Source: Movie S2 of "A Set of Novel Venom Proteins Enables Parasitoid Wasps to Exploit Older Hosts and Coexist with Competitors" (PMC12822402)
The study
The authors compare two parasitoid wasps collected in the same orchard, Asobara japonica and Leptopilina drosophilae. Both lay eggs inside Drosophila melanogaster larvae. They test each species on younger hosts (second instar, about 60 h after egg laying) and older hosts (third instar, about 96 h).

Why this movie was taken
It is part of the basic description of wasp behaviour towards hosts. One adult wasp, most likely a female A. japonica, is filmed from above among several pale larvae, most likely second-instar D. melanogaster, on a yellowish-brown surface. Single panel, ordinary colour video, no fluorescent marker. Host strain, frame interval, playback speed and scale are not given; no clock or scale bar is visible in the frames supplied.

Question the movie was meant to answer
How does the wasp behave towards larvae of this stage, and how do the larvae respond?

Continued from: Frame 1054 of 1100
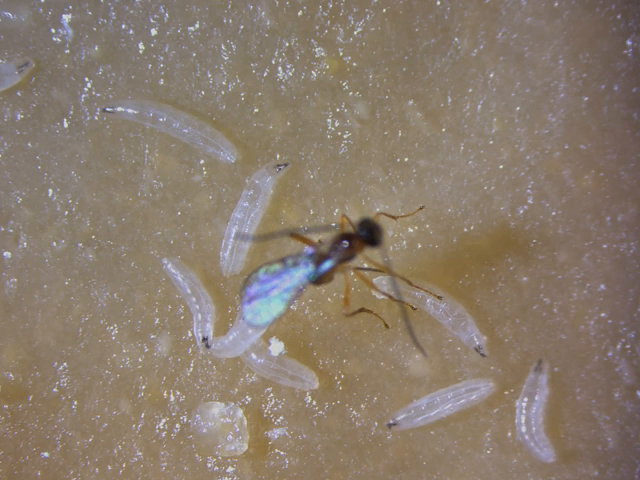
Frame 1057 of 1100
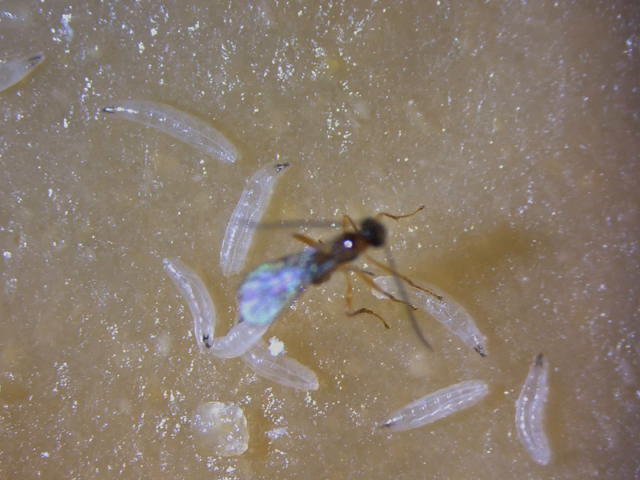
The wasp is moving out of her probing posture. Her body blurs while her feet stay sharp and planted, so she is likely rising on her legs. The rounded abdomen below her waist becomes less prominent as the wings shift and darken near their base, as expected if the abdomen is swinging back from its forward bend. The dark shaft, with no pale needle beyond it, becomes shorter and fainter and tips down short of the host's tail, which fits the ovipositor and sheath being carried away from the larva together, though tilting or covering by her legs contributes to the look. Egg transfer is not shown.

The host's tail and mouth hooks stay in place as she moves. The shaft's departure triggers no new thrashing, consistent with venom-dulled responsiveness; this interval is too brief to tell whether the larva can crawl once free.

The larva that recently turned aside advances with both ends moving forward, and another extends its head farther into view, so ordinary locomotion continues around the inactive host.

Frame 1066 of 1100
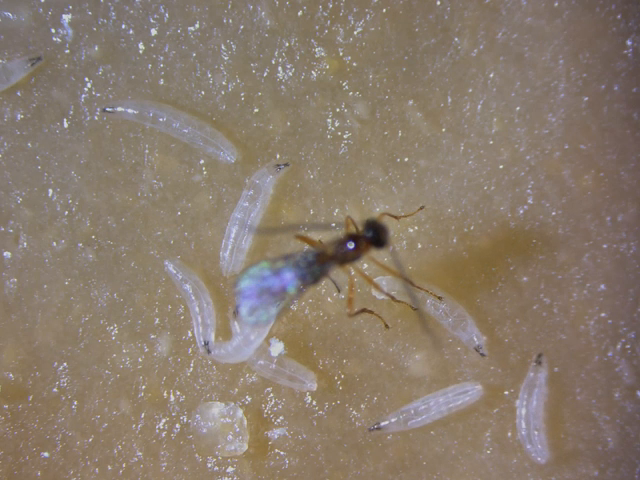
The wasp swings her ovipositor back and begins to fold it away, confirming that her long probe has ended. The dark shaft moves off from the host's tail, then swings down and back beneath her, until its curved free end hangs between her abdomen and near hind leg. That leg stays planted and distinct, so the shaft is not a leg; it is probably the ovipositor with its sheath, carried back as the abdomen unbends under the wings. Most of the swing comes early, then slows. The sequence fits a completed sting or egg-laying, but no egg is seen, and the frames alone cannot exclude that she rejected the host.

The host's tail and mouth hooks stay put throughout. With the shaft gone, anchoring by it no longer explains the stillness, which favours venom paralysis, although her feet still lie across the larva and recovery has had little time. Nearby, an untouched larva keeps crawling forward.

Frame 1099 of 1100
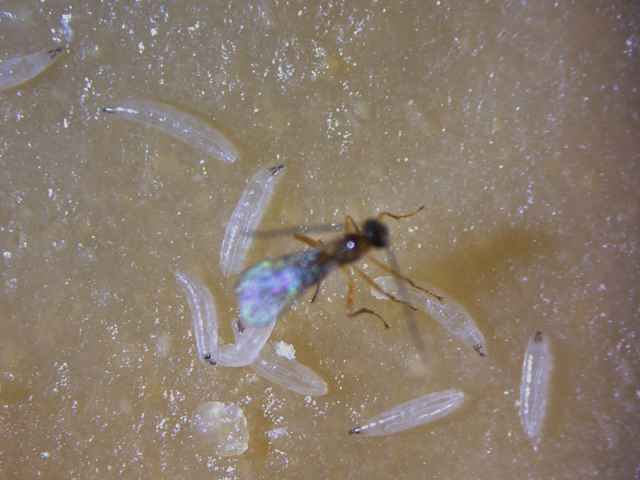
The wasp is still folding her ovipositor away after the probe, with no new strike visible before the record ends. The dark shaft swings farther back toward her wingtips, mostly early, then creeps and stays exposed, so stowing is incomplete. Her feet and body hardly move. That supports withdrawal, but she neither leaves nor visibly inspects the host. The paper's caption calls this a successful oviposition; the frames themselves show no egg and could not tell egg-laying from rejection.

The host does not crawl, bend or thrash, although the shaft is well clear. Continued stillness after withdrawal is the best evidence here for venom paralysis. Recovery is not seen, her feet still rest on the larva, and some untouched larvae also barely move.

Nearby, an untouched larva draws up its tail, then extends its mouth hooks, completing a forward stride, and two others also advance. In the pile, one larva pushes forward while another slides out tail first, carrying the pale clump with it; it may be retreating or being pushed.

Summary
A parasitoid female must hold a host long enough to sting it and, if it suits her, lay an egg, while larval nociceptors drive escape. Here a female *Asobara japonica* among second-instar larvae passes over nearly still larvae and follows one that is crawling (frames 52-160), antennae mostly raised. Her contact alone provokes no rolling. From about frame 161 a dark shaft, probably ovipositor and sheath, is swung forward beneath her and reaches the host by about frame 205.

Over frames 219-245 that host writhes while its middle is barely displaced, probably as the ovipositor pierces it, and by frame 319 it is quiet. A finer needle then extends beyond the shaft to its hind part. One leg covers the needle around frames 341-421, but the shaft does not shorten, so this is probably one continuous insertion, with the needle exposed from about 423 until it is withdrawn around 1015-1035. The host's front end nods in and out until about frame 645, then is almost motionless apart from a brief head push at 880-895; it makes no clear stride. She swings the shaft clear at 1055-1066 and is still folding it away at 1099, with the host still in place. Untargeted larvae crawl, turn and burrow throughout. Real durations are unknown because the frame interval is not given.

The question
The wasp follows one host (frames 52-160), aligns her ovipositor (161-211), holds one long probable insertion (about 220-1015) and withdraws (1015-1066). The host crawls, writhes briefly (219-245), then quietens in steps and stays quiet during a close encounter with another larva (839-863) and after withdrawal. The paper's caption calls this a successful oviposition; the frames do not show the egg, the needle's tip or recovery. The sequence favours partial venom paralysis. In other work, temporary paralysis is known in several *Asobara* species, and *A. japonica* venom alone paralyses permanently or kills (PMC7828074) unless neutralised by oviduct fluid (PMC4965004). Yet quiet is not proof: in the companion film of *Leptopilina drosophilae* on the same stage, the probed host also stays in place as the wasp moves off, and some unattacked larvae here are equally still. With one wasp and one main host, the movie cannot establish typical behaviour or compare species or host ages.

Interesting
1. The host loses movement in order: striding stops after the writhing, front-end nods continue to about frame 645, then the mouth hooks stay within about one per cent of body length to frame 865. Forward crawling waves begin at the tail, near where she probes, so venom might act locally first and spread forward; anchoring is the alternative for the lost strides. Confidence is low to moderate, because the head moves again at 880-895. Calcium imaging of body-wall muscles after venom or saline injection at either end would test this.

2. One distant larva never visibly moves from frame 1 to 1099, and another beside the wasp moves its head while its tail stays in place. Both may have been stung before filming, or may be resting or feeding. Confidence is low. Continuous filming from the wasp's introduction, then dissection for eggs, would tell.

3. She stands on nearly still larvae but pursues a crawling one (frames 52-160). Movement may mark a worthwhile host, or stillness a host already attacked. Confidence is low from a single choice. Offering mobile, reversibly immobilised and already parasitised larvae together would separate these.

